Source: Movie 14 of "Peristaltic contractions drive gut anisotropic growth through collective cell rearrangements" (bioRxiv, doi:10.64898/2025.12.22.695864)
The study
The authors culture pieces of caecum (a paired, straight side tube of the gut) from embryonic day 10 (E10) chicken embryos, alter gut contractions with drugs or light, and examine tissue growth and the behaviour of circular smooth muscle cells.

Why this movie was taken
It is part of the live imaging of cell division in the circular smooth muscle layer. A fragment of the proximal caecum (P2) was cultured from E10 in DMSO, the vehicle control; a companion movie uses nifedipine, a calcium channel blocker used to arrest contractions. Cells were labelled by electroporation with GAP-Orange (red, outlines cell shape) and H2B-EGFP (green, nuclei; can look yellow-green in the overlay). Single panel, a magnified strip around one smooth muscle cell in lateral view. Printed axes: vertical is circumferential (Circm), horizontal is longitudinal along the gut (Longt). Widefield fluorescence, one image every 10 min; printed clock runs 0 to 80 min. No scale bar.

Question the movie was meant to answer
What do the cell and its nucleus do over this period, and how is any division oriented relative to the gut axes?

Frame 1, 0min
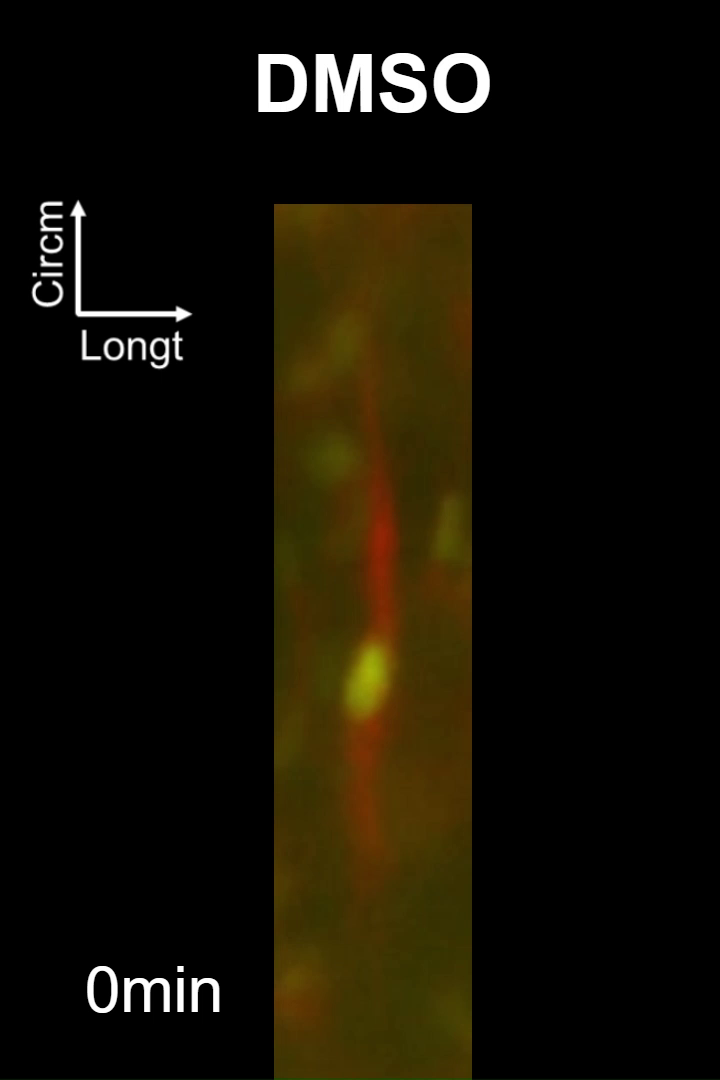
The circular smooth muscle layer wraps the gut tube, and its spindle-shaped cells lie along the circumference so that their shortening narrows the lumen. Actomyosin drives that shortening, triggered largely by calcium entering through voltage-gated channels. In embryonic gut these cells contract while still proliferating, so a cell that is stretched around the tube must also find a way to divide. The axis of division matters because daughters separating circumferentially would add cells around the ring, whereas daughters separating longitudinally would add cells along the tube. DMSO should leave contractions intact, giving the reference for nifedipine-arrested tissue.

At the start, this cell is a single, highly elongated smooth muscle cell. GAP-Orange, which marks its membrane, shows two thin processes running almost exactly circumferentially from the nucleus, one extending further than the other. H2B-EGFP, which marks chromatin, fills one compact oval nucleus whose long axis is tilted only slightly from the cell's. The cell has neither rounded up nor separated its chromatin, so it is either in interphase or, possibly, approaching mitosis; widefield blur hides the chromatin texture that would distinguish these. Electroporation labels cells sparsely, so the fainter nuclei nearby probably belong to other labelled cells, some out of focus.

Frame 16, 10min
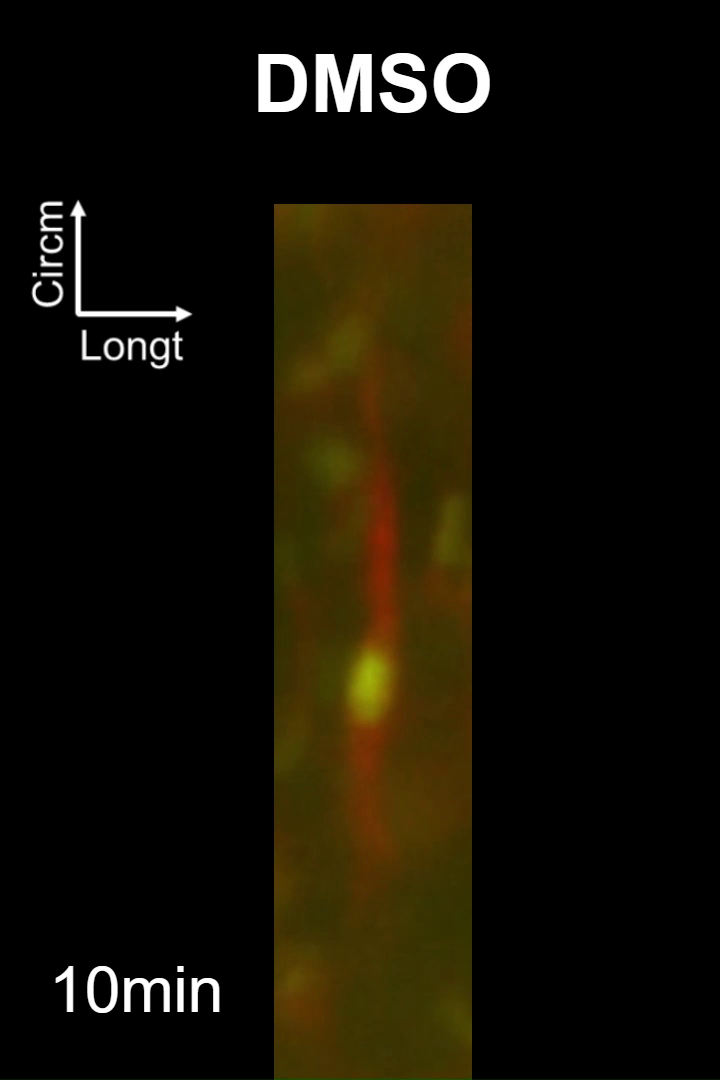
The cell stays stretched around the gut circumference and has not begun to divide visibly. GAP-Orange still shows both processes, essentially unchanged in reach, and H2B-EGFP still fills a single nucleus, so there is no sign of cell rounding or chromatid separation.

The nucleus has mainly turned: its long axis now lies about 8° from the circumference instead of 16°, so it sits closer to the line of the cell. It is only marginally shorter, and neither its area nor its H2B-EGFP brightness has changed by more than a few per cent, so the chromatin shows no measurable compaction yet. The turn could come from cytoskeletal forces repositioning the nucleus, possibly as the cell prepares for mitosis, or from a small contraction-related shift of the tissue; neighbouring nuclei have also moved slightly. One time point cannot separate these.

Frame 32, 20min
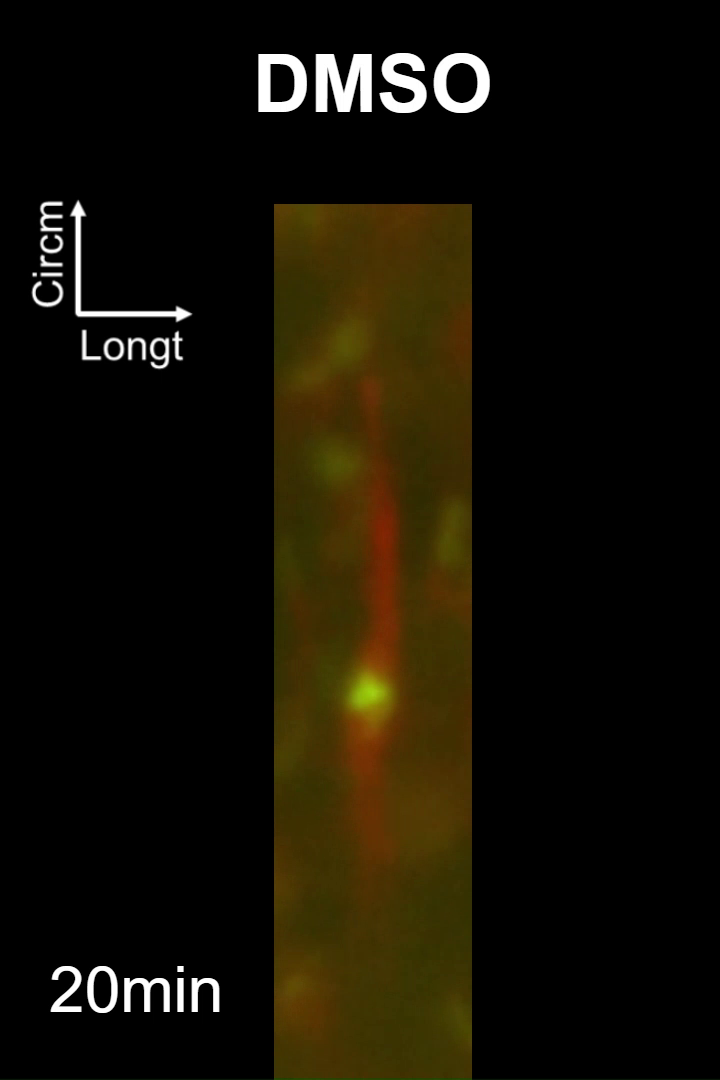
The cell has very probably entered mitosis, condensing its chromatin and losing its interphase nuclear shape. Within one 10 min interval, the H2B-EGFP signal has collapsed from a circumferentially elongated oval into a smaller, brighter, slightly angular mass covering about 40% less area. The total H2B-EGFP signal hardly changes, as expected when the same histones are packed into condensed chromosomes and not when a nucleus merely rotates or drifts out of focus.

The dense part is now about as wide along the gut as around it, but a dimmer tail of chromatin still points toward the shorter process. That fits prometaphase, with some chromosomes not yet gathered, better than a finished metaphase plate. A plate lying longitudinally would place the spindle along the circumference, but widefield blur leaves this provisional, and the chromatids have not separated.

GAP-Orange still outlines both long processes, with only a faint, slightly wider zone beside the chromatin. The cell has therefore not withdrawn its arms to become a sphere; any rounding is confined to the cell body. Keeping the processes could preserve a memory of the circumferential axis to guide the spindle, though spindle and cortical cues are not labelled here.

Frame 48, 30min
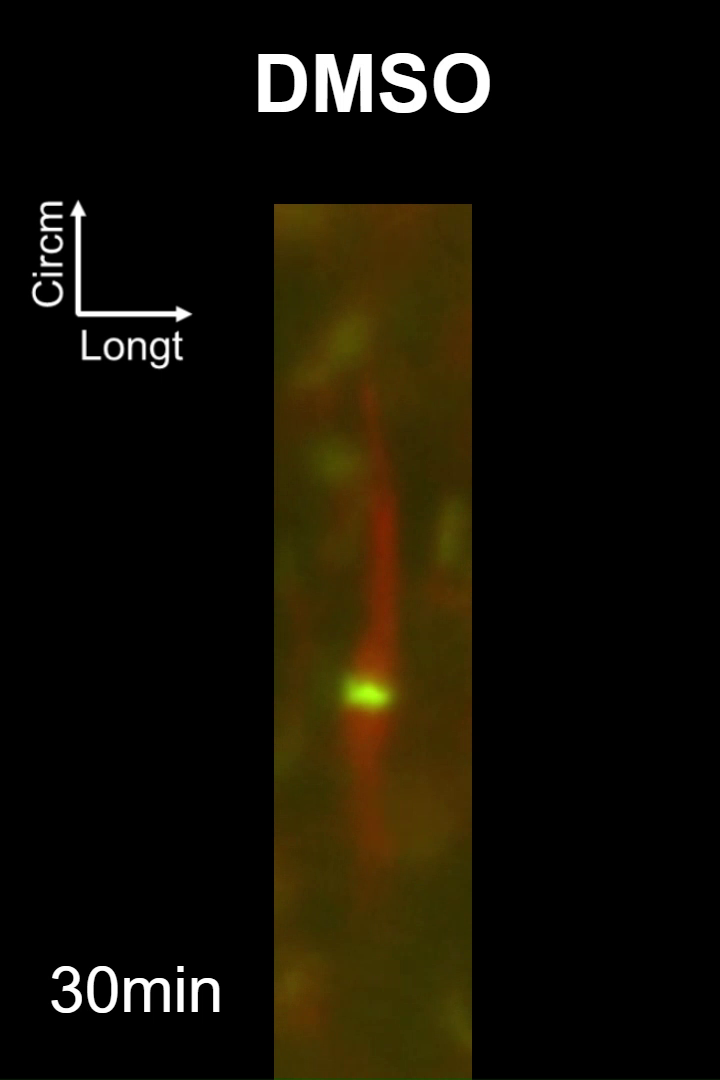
The cell has now aligned its chromosomes into what is almost certainly a metaphase plate. H2B-EGFP has sharpened from the angular mass into a bright, compact bar, clearly wider along the gut than around it and tilted only slightly, which strengthens the provisional reading at 20 min. Balanced pulling by spindle microtubules on paired sister kinetochores would gather chromosomes this way, and because a spindle lies perpendicular to its plate, this one probably points around the circumference, along the cell's own long axis. The sisters have not visibly separated, so the division axis is still a prediction.

GAP-Orange shows both processes still extended on either side of the plate, with little change in reach. The cell therefore reaches metaphase without fully rounding up, unlike many cultured cells. The plate nearly spans the narrow cell body, so geometry alone could favour a lengthwise spindle; tension along the processes might also contribute, but is not measured here.

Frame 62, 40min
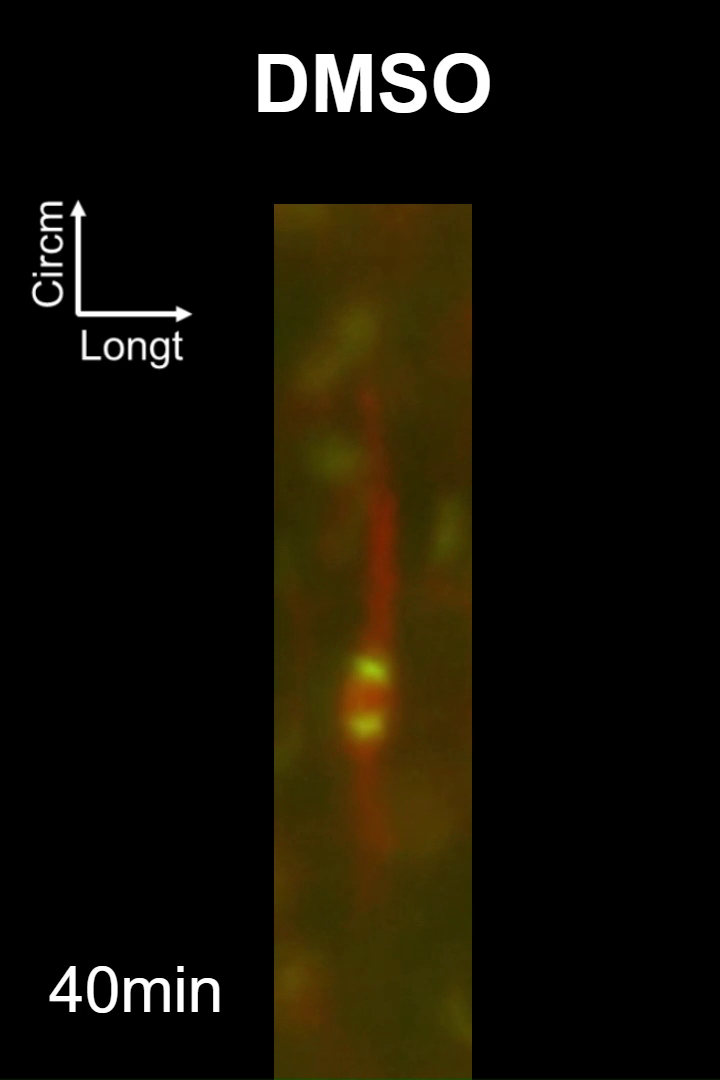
The cell has passed through anaphase onset and is dividing along the gut circumference. The single metaphase plate has become two smaller H2B-EGFP masses, one toward each process and at roughly similar distances from the old plate. The line joining them lies within a few degrees of the circumferential axis, confirming the spindle direction predicted at 30 min. Underneath, separase has presumably cut the cohesin holding sister chromatids together, letting the spindle pull them apart; all of this fits within one 10 min interval. Each mass is dimmer than the plate, as expected if each holds half the chromatin.

GAP-Orange now shows a swollen, brighter cell body between the chromatids, so local rounding is clearer than before, while both processes remain extended. The brightening could reflect membrane gathering at the midzone or simply a thicker cell body in widefield. No cleavage furrow is evident, so the chromosomes have separated but cytokinesis is not yet demonstrated.

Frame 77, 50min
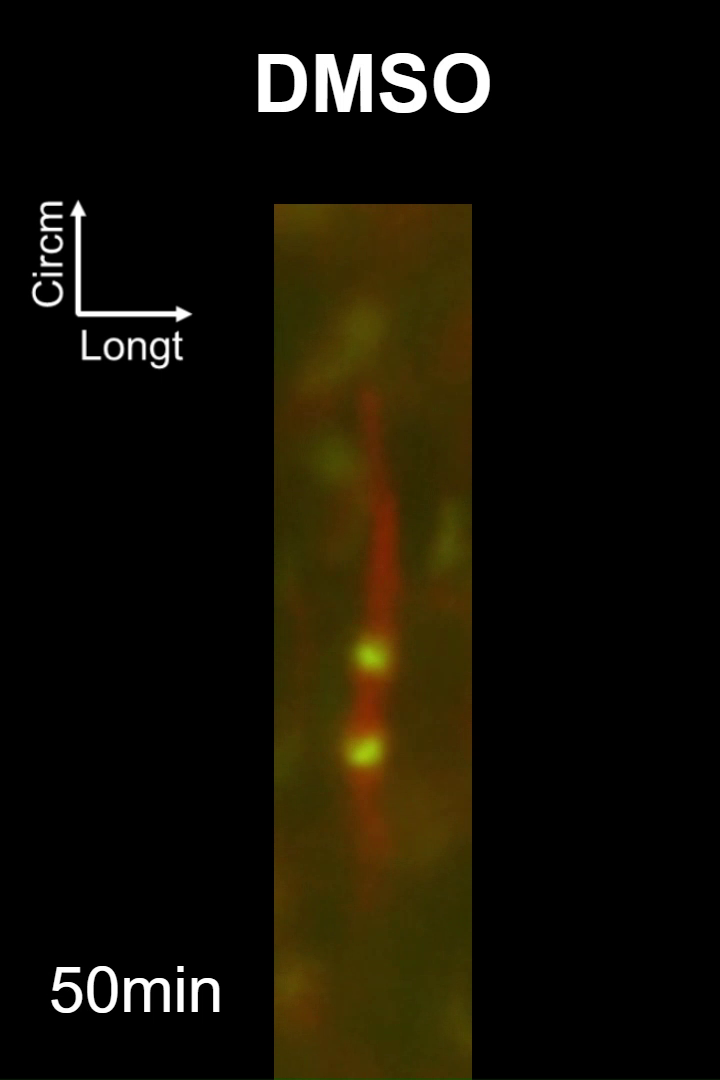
The cell has moved into late anaphase or telophase, and its two chromatin sets have been carried further apart around the gut circumference. The distance between their centres has grown by about three quarters, and the line joining them is only 3–4° off that axis, so the division orientation has held. Sliding of antiparallel midzone microtubules and pulling at the spindle poles probably drive this elongation. The mass on the shorter-process side moved further, though a small shift of the whole tissue contributes. Both masses are rounder, but only the one on the shorter-process side is clearly brighter, and total H2B-EGFP rises by about a fifth, so better focus explains the brightening more readily than compaction.

The cell is now pinching in at its equator. The body that was widest midway between the chromatids at 40 min has become narrowest there: the GAP-Orange outline has lost about 40% of its width and forms a waist between two broader lobes, each holding one chromatin set. An actomyosin ring constricting the equator would do this, so cytokinesis is very probably under way, although the ring is unlabelled and no gap is resolved. Each chromatin set now sits at the base of a persisting process, so each daughter would inherit one arm.

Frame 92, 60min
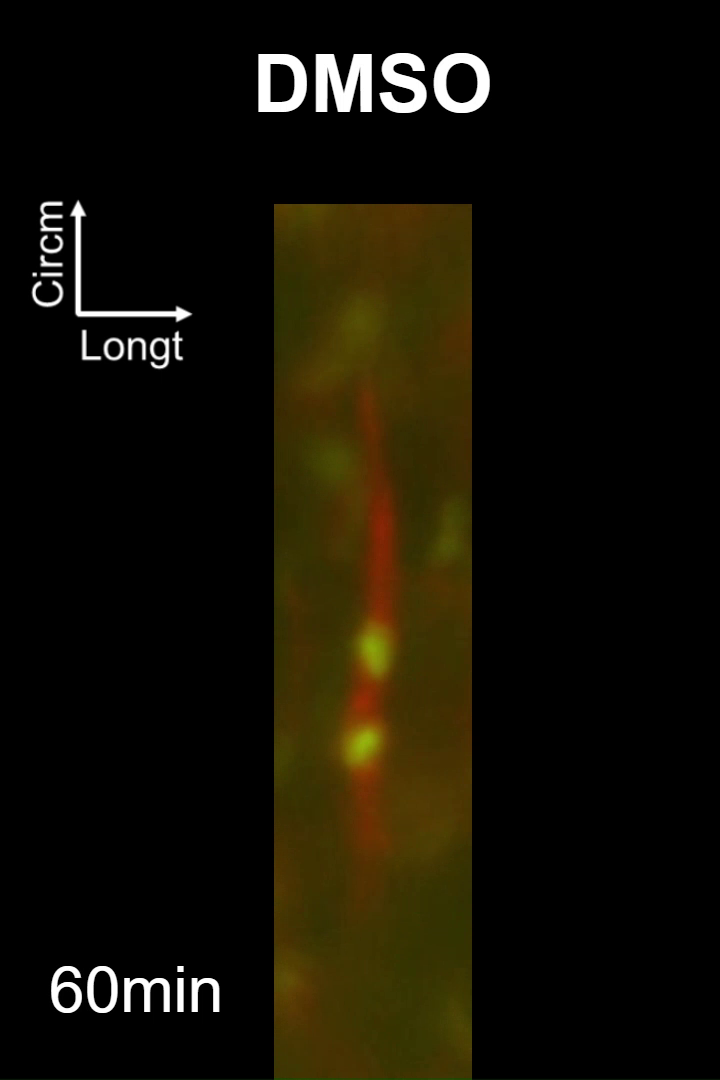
The cell has probably passed into telophase: chromatid separation has paused and both daughters are starting to rebuild nuclei. The distance between the H2B-EGFP masses is essentially unchanged, and the pair has only shifted slightly together toward the longer process. Each mass is larger and less intense than at 50 min while total H2B-EGFP stays the same, as expected if chromosomes are decondensing inside re-forming envelopes, though defocus could contribute. The daughter nucleus on the longer-process side is already stretching along the circumference, while its sister is still compact and oblique. Re-formed nuclei may be squeezed into shape by the narrow cell bodies.

The line joining the nuclei remains within about 10° of the circumference. GAP-Orange has brightened into a short, slightly oblique node close to midway between them, at the narrowest part of the link. Membrane gathered around an ingressed furrow or an early midbody would look like this. The daughters still appear joined there, so abscission is not shown. Both processes persist, leaving one arm for each daughter.

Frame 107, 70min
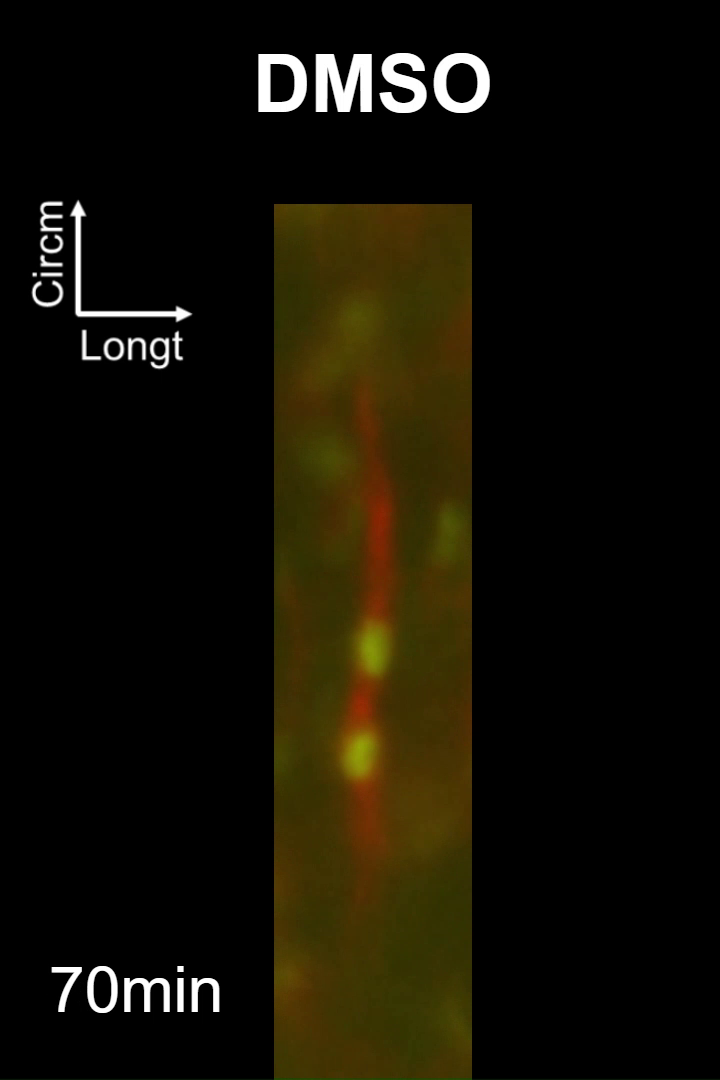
The daughters are probably in late telophase or early G1, rebuilding elongated nuclei in line with the gut circumference. The daughter nucleus on the shorter-process side has changed most: its compact, oblique H2B-EGFP mass is now a larger, softer oval turned toward the circumference, much like its sister. Chromatin decondensing inside a re-formed envelope, within a narrow cell body, would produce this, and the matching change in both daughters makes defocus alone less likely.

That same nucleus has also moved away from its sister, widening their spacing by about 12%, so separation has resumed after the pause at 60 min. Residual midzone elongation is possible, but daughters respreading or pulling along their arms could also separate the nuclei. The pair stays within about 10° of the circumference.

GAP-Orange still links the nuclei through a slightly slimmer bridge, and its bright node now lies almost exactly midway between them. A persistent node at the narrowest point fits a midbody with membrane packed around it, but no midbody protein is labelled and abscission is not resolved. Both processes persist, so each daughter appears to keep one inherited arm and the parent's orientation.

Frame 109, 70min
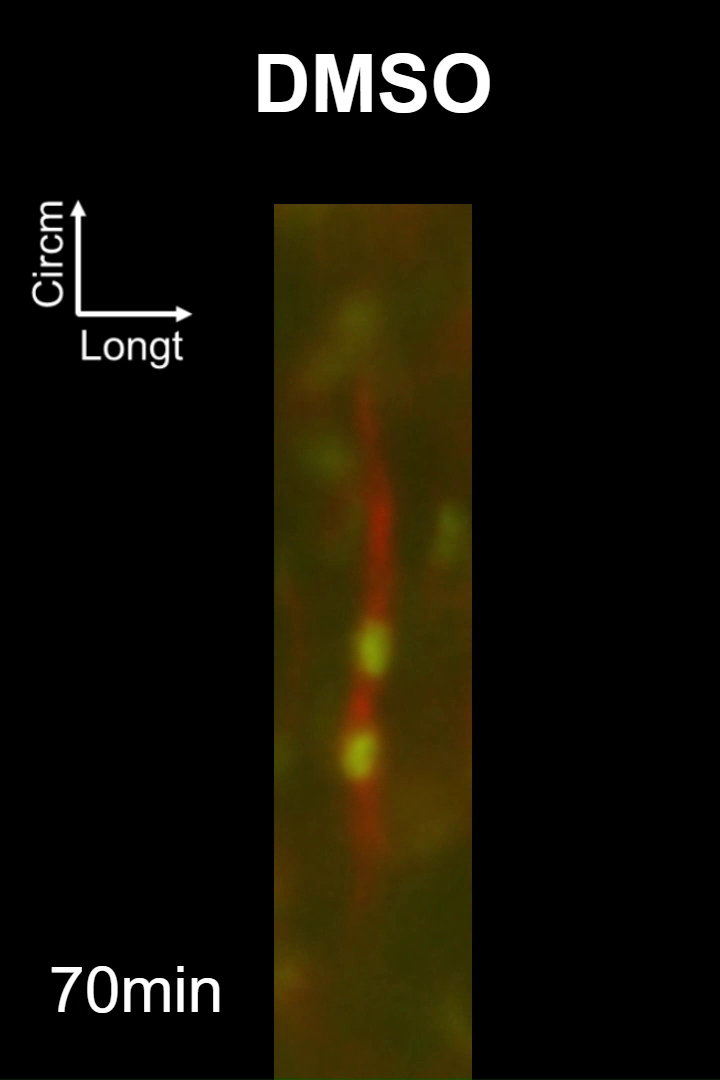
The daughters show no new behaviour here, because the clock still reads 70 min and this is the same time point held on screen. The two H2B-EGFP nuclei keep the same shape, spacing and near-circumferential alignment, and the GAP-Orange bridge and both processes are unchanged. This sameness cannot be taken as evidence that the nuclei have stopped separating or that the daughters have settled into G1.

The open questions therefore remain as they were: whether the wider nuclear spacing at 70 min came from residual midzone elongation or from the daughters respreading along their arms, and whether abscission has occurred. The 80 min image can test whether the spacing keeps growing, but widefield GAP-Orange may not resolve a thin midbody connection.

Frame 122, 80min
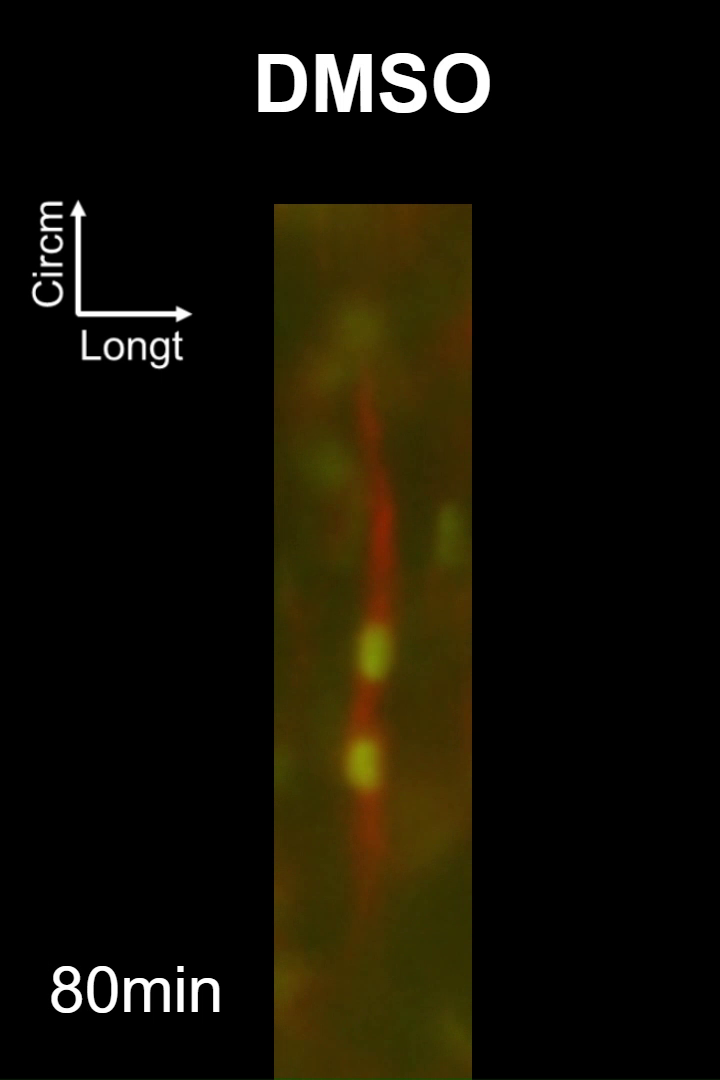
The daughters are probably settling into early G1 as two elongated smooth muscle cells in line around the gut circumference. Both H2B-EGFP nuclei are now smooth ovals, each about a tenth longer than at 70 min, and the one on the shorter-process side has turned into line with that axis, as expected while chromatin decondenses within narrow cell bodies. Their spacing has grown by only about 5%, and the line joining them lies 5–6° off the circumference. Fast anaphase separation has therefore given way to slow spreading at most; a change this small could partly reflect tissue movement.

The GAP-Orange node between the nuclei has faded to little more than the level of the membrane beside it. Membrane dispersing from a maturing midbody could do this, as could a change of focus. A thin link remains, so abscission is unproven. In cultured human cells, abscission often follows about an hour after the bridge forms (PMC10390626), so a link at this stage would be unremarkable.

The longer process holds its reach. The shorter one has brightened by roughly a fifth along its whole length, which makes its faint tip visible further out. That fits membrane delivery or better focus as well as growth, so respreading along this arm is not established.

In this control cell, division added a nucleus along the circumference without loss of the parent's long processes. Whether contraction set that orientation cannot be judged from this cell alone.

